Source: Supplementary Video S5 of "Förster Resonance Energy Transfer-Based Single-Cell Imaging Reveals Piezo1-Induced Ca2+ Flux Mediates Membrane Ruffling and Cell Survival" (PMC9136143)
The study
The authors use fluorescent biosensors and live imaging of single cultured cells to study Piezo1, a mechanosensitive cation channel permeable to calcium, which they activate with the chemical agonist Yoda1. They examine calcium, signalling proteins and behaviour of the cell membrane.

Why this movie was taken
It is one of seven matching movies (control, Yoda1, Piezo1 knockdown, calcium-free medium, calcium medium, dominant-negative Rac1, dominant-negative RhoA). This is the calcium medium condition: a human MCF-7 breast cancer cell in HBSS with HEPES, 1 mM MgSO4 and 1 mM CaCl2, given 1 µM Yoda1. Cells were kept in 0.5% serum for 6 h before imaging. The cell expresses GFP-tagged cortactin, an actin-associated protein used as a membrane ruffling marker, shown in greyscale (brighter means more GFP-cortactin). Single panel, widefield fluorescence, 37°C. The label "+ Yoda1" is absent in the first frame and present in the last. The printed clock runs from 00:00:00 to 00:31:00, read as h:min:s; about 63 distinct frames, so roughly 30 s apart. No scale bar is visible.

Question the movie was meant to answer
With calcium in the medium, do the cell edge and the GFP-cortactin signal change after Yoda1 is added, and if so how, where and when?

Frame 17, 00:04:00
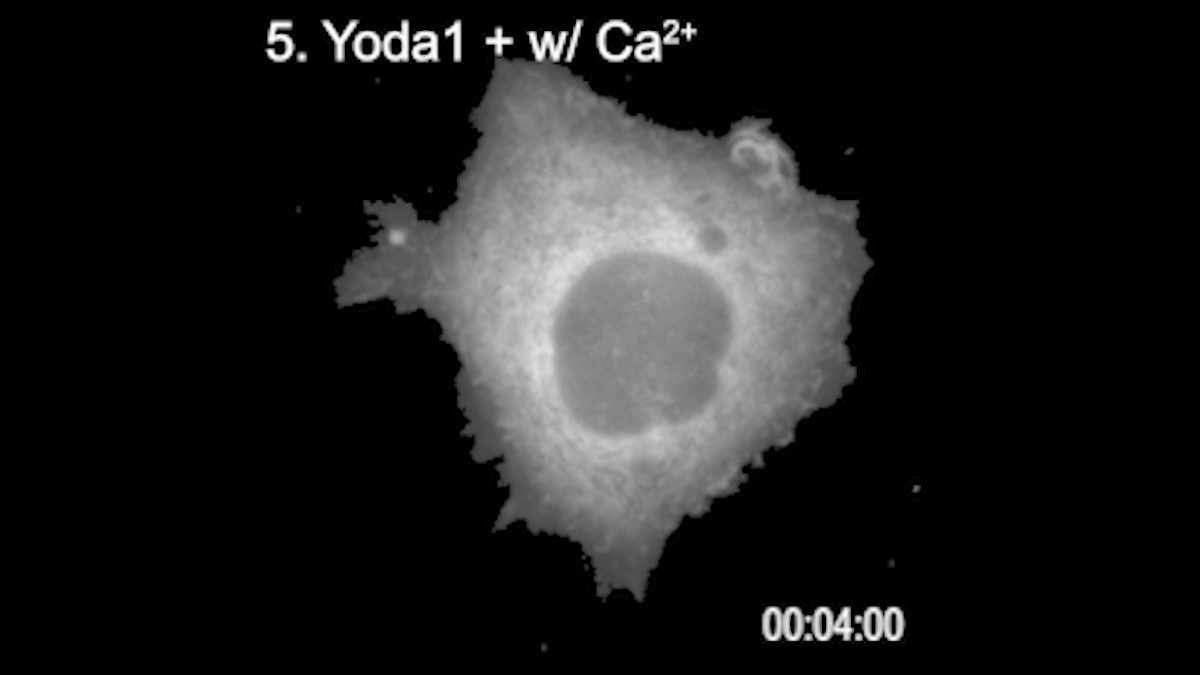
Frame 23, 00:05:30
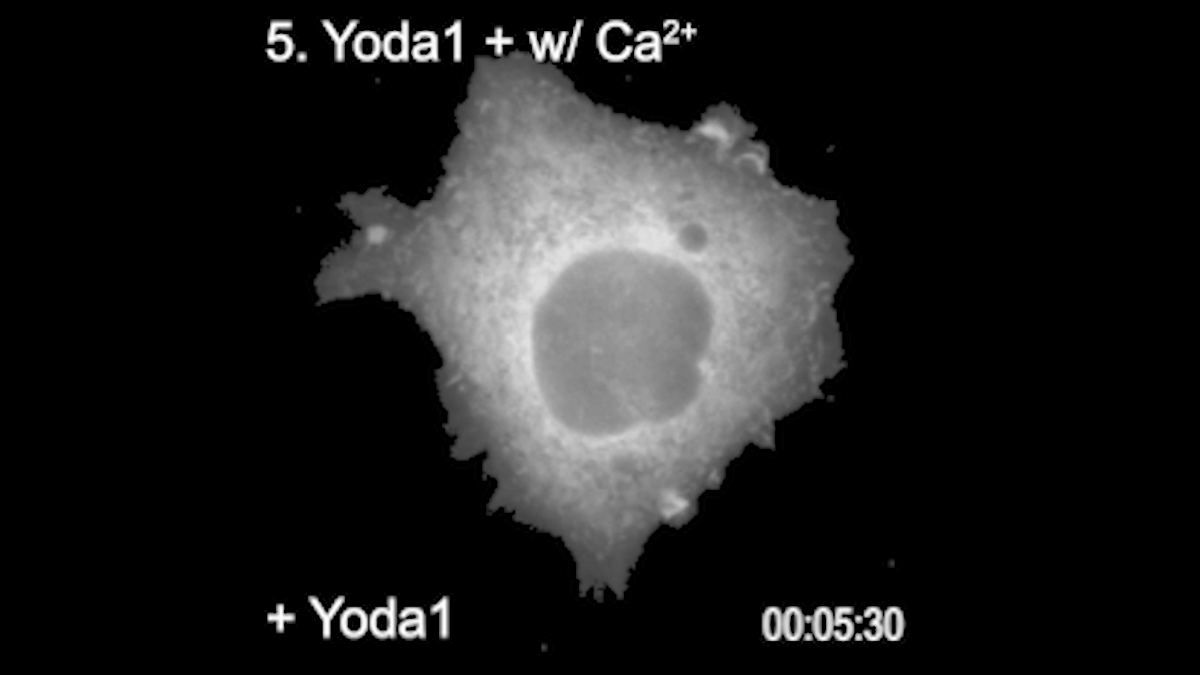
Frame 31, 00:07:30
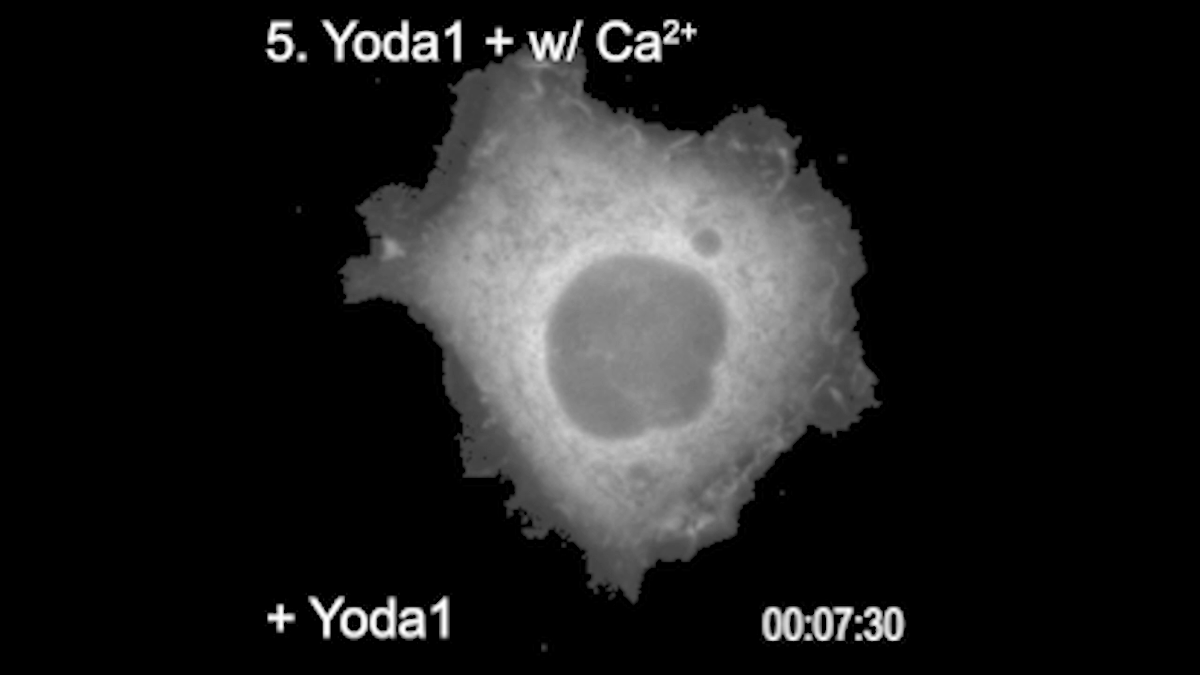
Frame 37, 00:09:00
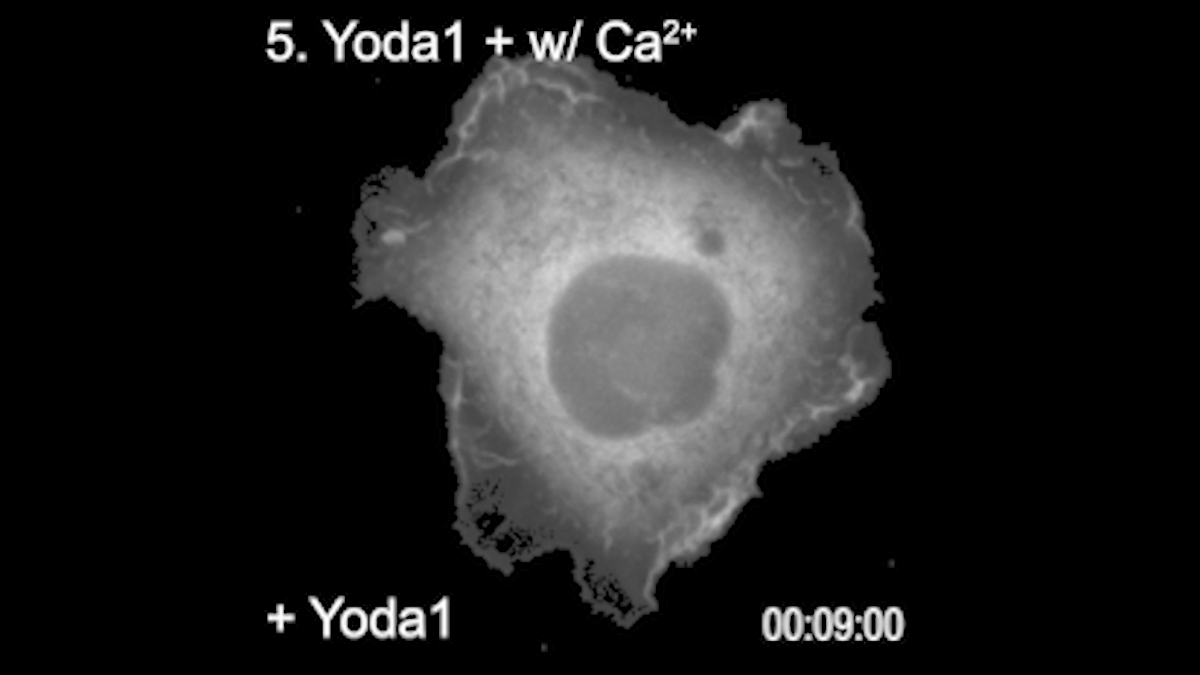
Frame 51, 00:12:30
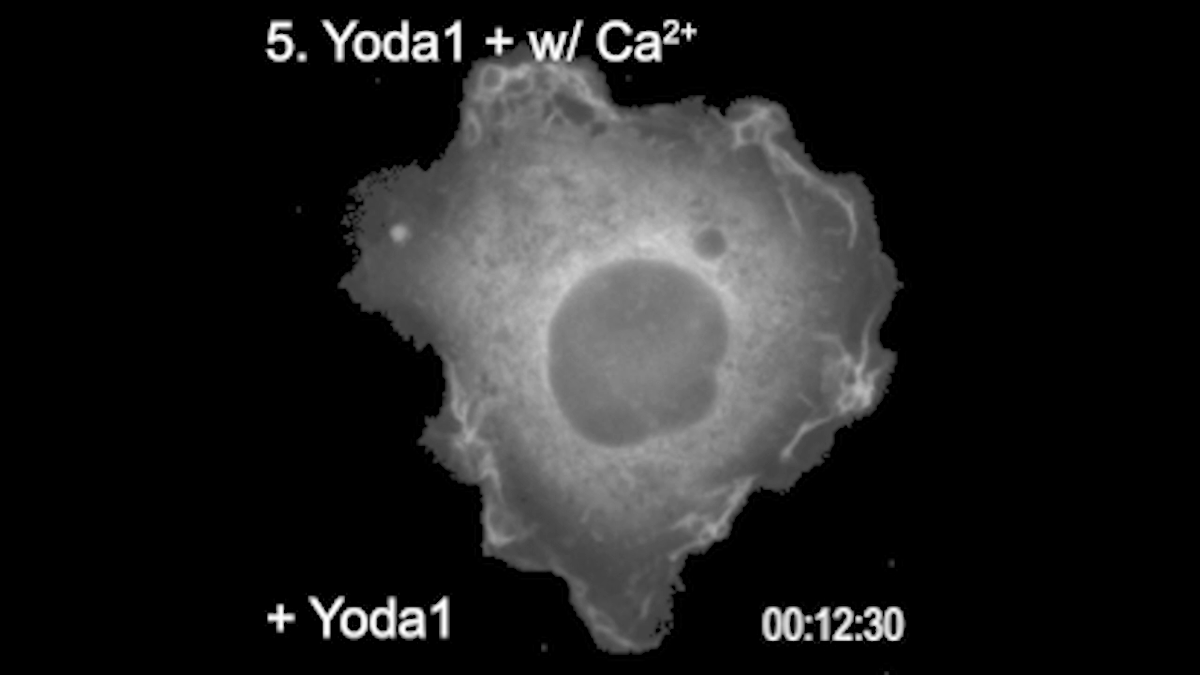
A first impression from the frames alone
Existing cortactin structures loosen or deform just as spreading starts, then rebuild. Seen: at 7:00-7:30 the compact shoulder and lower-flank folds break into fine arcs and streaks, and the round lobe spot becomes irregular, as thin sheets advance on about half of the perimeter. By 8:00-9:00 thick cortactin folds are back and by about 10:30 the spot is round again. Established: a calcium surge can transiently reorganise actin in other cells, through severing proteins or formins such as INF2. Inference: Yoda1 may first reset existing branched networks and then drive new ones, rather than simply amplifying them. Ordinary ruffle turnover, already present before Yoda1, could coincide by chance.

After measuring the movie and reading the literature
One cortactin fold loosens as Yoda1 spreading starts
As one breast cancer cell starts spreading after Piezo1 activation, one of three bright cortactin structures breaks up and re-forms within about two minutes, but such collapses also happen before the drug, so a general 'reset' of old structures is not shown.

What the claim would need is missing: no movie images F-actin or calcium with cortactin, no vehicle movie starts with a ruffling cell, and there is one calcium-medium cell. Cause and mechanism are therefore untested.

The cell was already ruffling before Yoda1. One fold sat on the upper right shoulder, another came and went on the lower right flank, and a bright cortactin spot sat in the left lobe. The label appears at 5.0 min and the outline begins to grow at 7.0 min. Are these older structures first dismantled and then rebuilt?

One of three is. The shoulder fold breaks into fine arcs at 7.0-7.5 min and is back by 8.5-9.0. Its signal falls to 102, below every earlier value (121-272), then climbs to 383. This is the lowest point of the movie in 13 of 18 measurement variants, and focus is normal.

The other two do not follow. The flank becomes finer in texture, but its signal stays at 132-171, inside its earlier range, then doubles. The lobe spot deforms at 5.5-6.0 min, before the claimed window, as the sample shifts after drug addition; it was also elongated in the first 2.5 minutes. The whole rim dips only slightly, at 6.0-6.5 min.

Collapse and regrowth is normal here. Of six such events in the two folds, two precede Yoda1, one is at onset and three are late. The shoulder lost 46% and the flank 69% before Yoda1, against 50% for the shoulder at onset. In the one other fair test, the RhoA N19 cell, folds grow as spreading starts and dip only later, not below baseline.

A reset is still biologically reasonable. In MCF-7 cells a calcium rise moves actin from cortex to ER through INF2, reverses within five minutes, and protrusions follow. The source paper's calcium rises within minutes in this medium. The matching perinuclear gain was only 3-5%, without a distinct ring, and small rises also occurred in Video2 and the calcium-free movie. That neither supports nor excludes a reset.

The source paper compares ruffling velocity before and after Yoda1 and shows no initial loss in Figures 7-9 or Supplementary Figure S6.

Seen: a brief collapse and re-formation of one fold at spreading onset. Inferred: ordinary turnover meeting new sheet growth. If a reset were proven, it would be a known MCF-7 response with Piezo1 as trigger. Deciding needs many cells with F-actin and calcium at second resolution, vehicle addition and INF2 knockdown.

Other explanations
1. Calcium-mediated actin reset and rebound (about 15%). For: established in MCF-7, the strongest responder tested: cortical loss and ER/perinuclear gain peaking within a minute, reversal within 5 min, protrusions correlated with its end. Mean calcium rises within about 1-3 min in this medium. Perinuclear GFP-cortactin (15-30 px) rises 3-5% at 6.0-7.0 min. Against: flank not lowered; Video7 folds rise at onset; no distinct ring; Video2 shows a similar 3-5% change and calcium-free Video4 about 2%, and nuclear signal drifts as much. Cortactin is not an F-actin marker.
2. Handling at addition: sample shift and brief focus change as sole cause (about 10%). For: both at 5.5 min, with the first spot change. Against: the shoulder trough is 1.5 min later with a normal focus measure and sharp images.
3. Calcium/KCa3.1 suppression of ruffles, as for EGF ruffles in A431 (under 5%): there Yoda1 reduces ruffling; here strong ruffling follows.

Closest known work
Nearest: PMC5140269 (opened), calcium-mediated actin reset, studied mainly in MCF-7: cortical F-actin falls, ER/perinuclear actin forms through INF2, reverses within 5 min, protrusions follow. Same: cell line, calcium trigger, loss then spreading. Differs: ionomycin, ATP or wounding, Lifeact, whole cortex; not Yoda1, not cortactin ruffles. Left as new, if real: the Piezo1 trigger and the uneven response of ruffles. PMC9012786 (opened): Yoda1 blocks EGF ruffles and Rac1 activation in A431; opposite outcome. Abstracts only: PMC5428229 (STIM1/ORAI1 and cortactin-rich ruffles), PMC9076686 (calcium bursts and Swip-1 lamellipodial actin), PMC8042924 (Rac1 activation alone makes ruffles).

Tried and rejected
Fold excess with 3 filter pairs, 3 cut-offs and 2 ROIs per fold. Fine-ridge fragments in the rim: 61 at 7.0 and 51 at 7.5 min against 45-55 before, so fragmentation is at most marginal; total ridge area is lowest at 6.5 min (3124 against 3708-4289 at 0-6 min), which favours a small loss. Perinuclear bands: small and not specific; segmentation failed in Video7 and some Video2 frames. Correlation between structures: none. Absolute rim sums in Videos 2, 4, 6, 7 jump with mask and label changes and were used only qualitatively. The object found in a check is a fixed pixel; the moving speck in a check was used for drift.

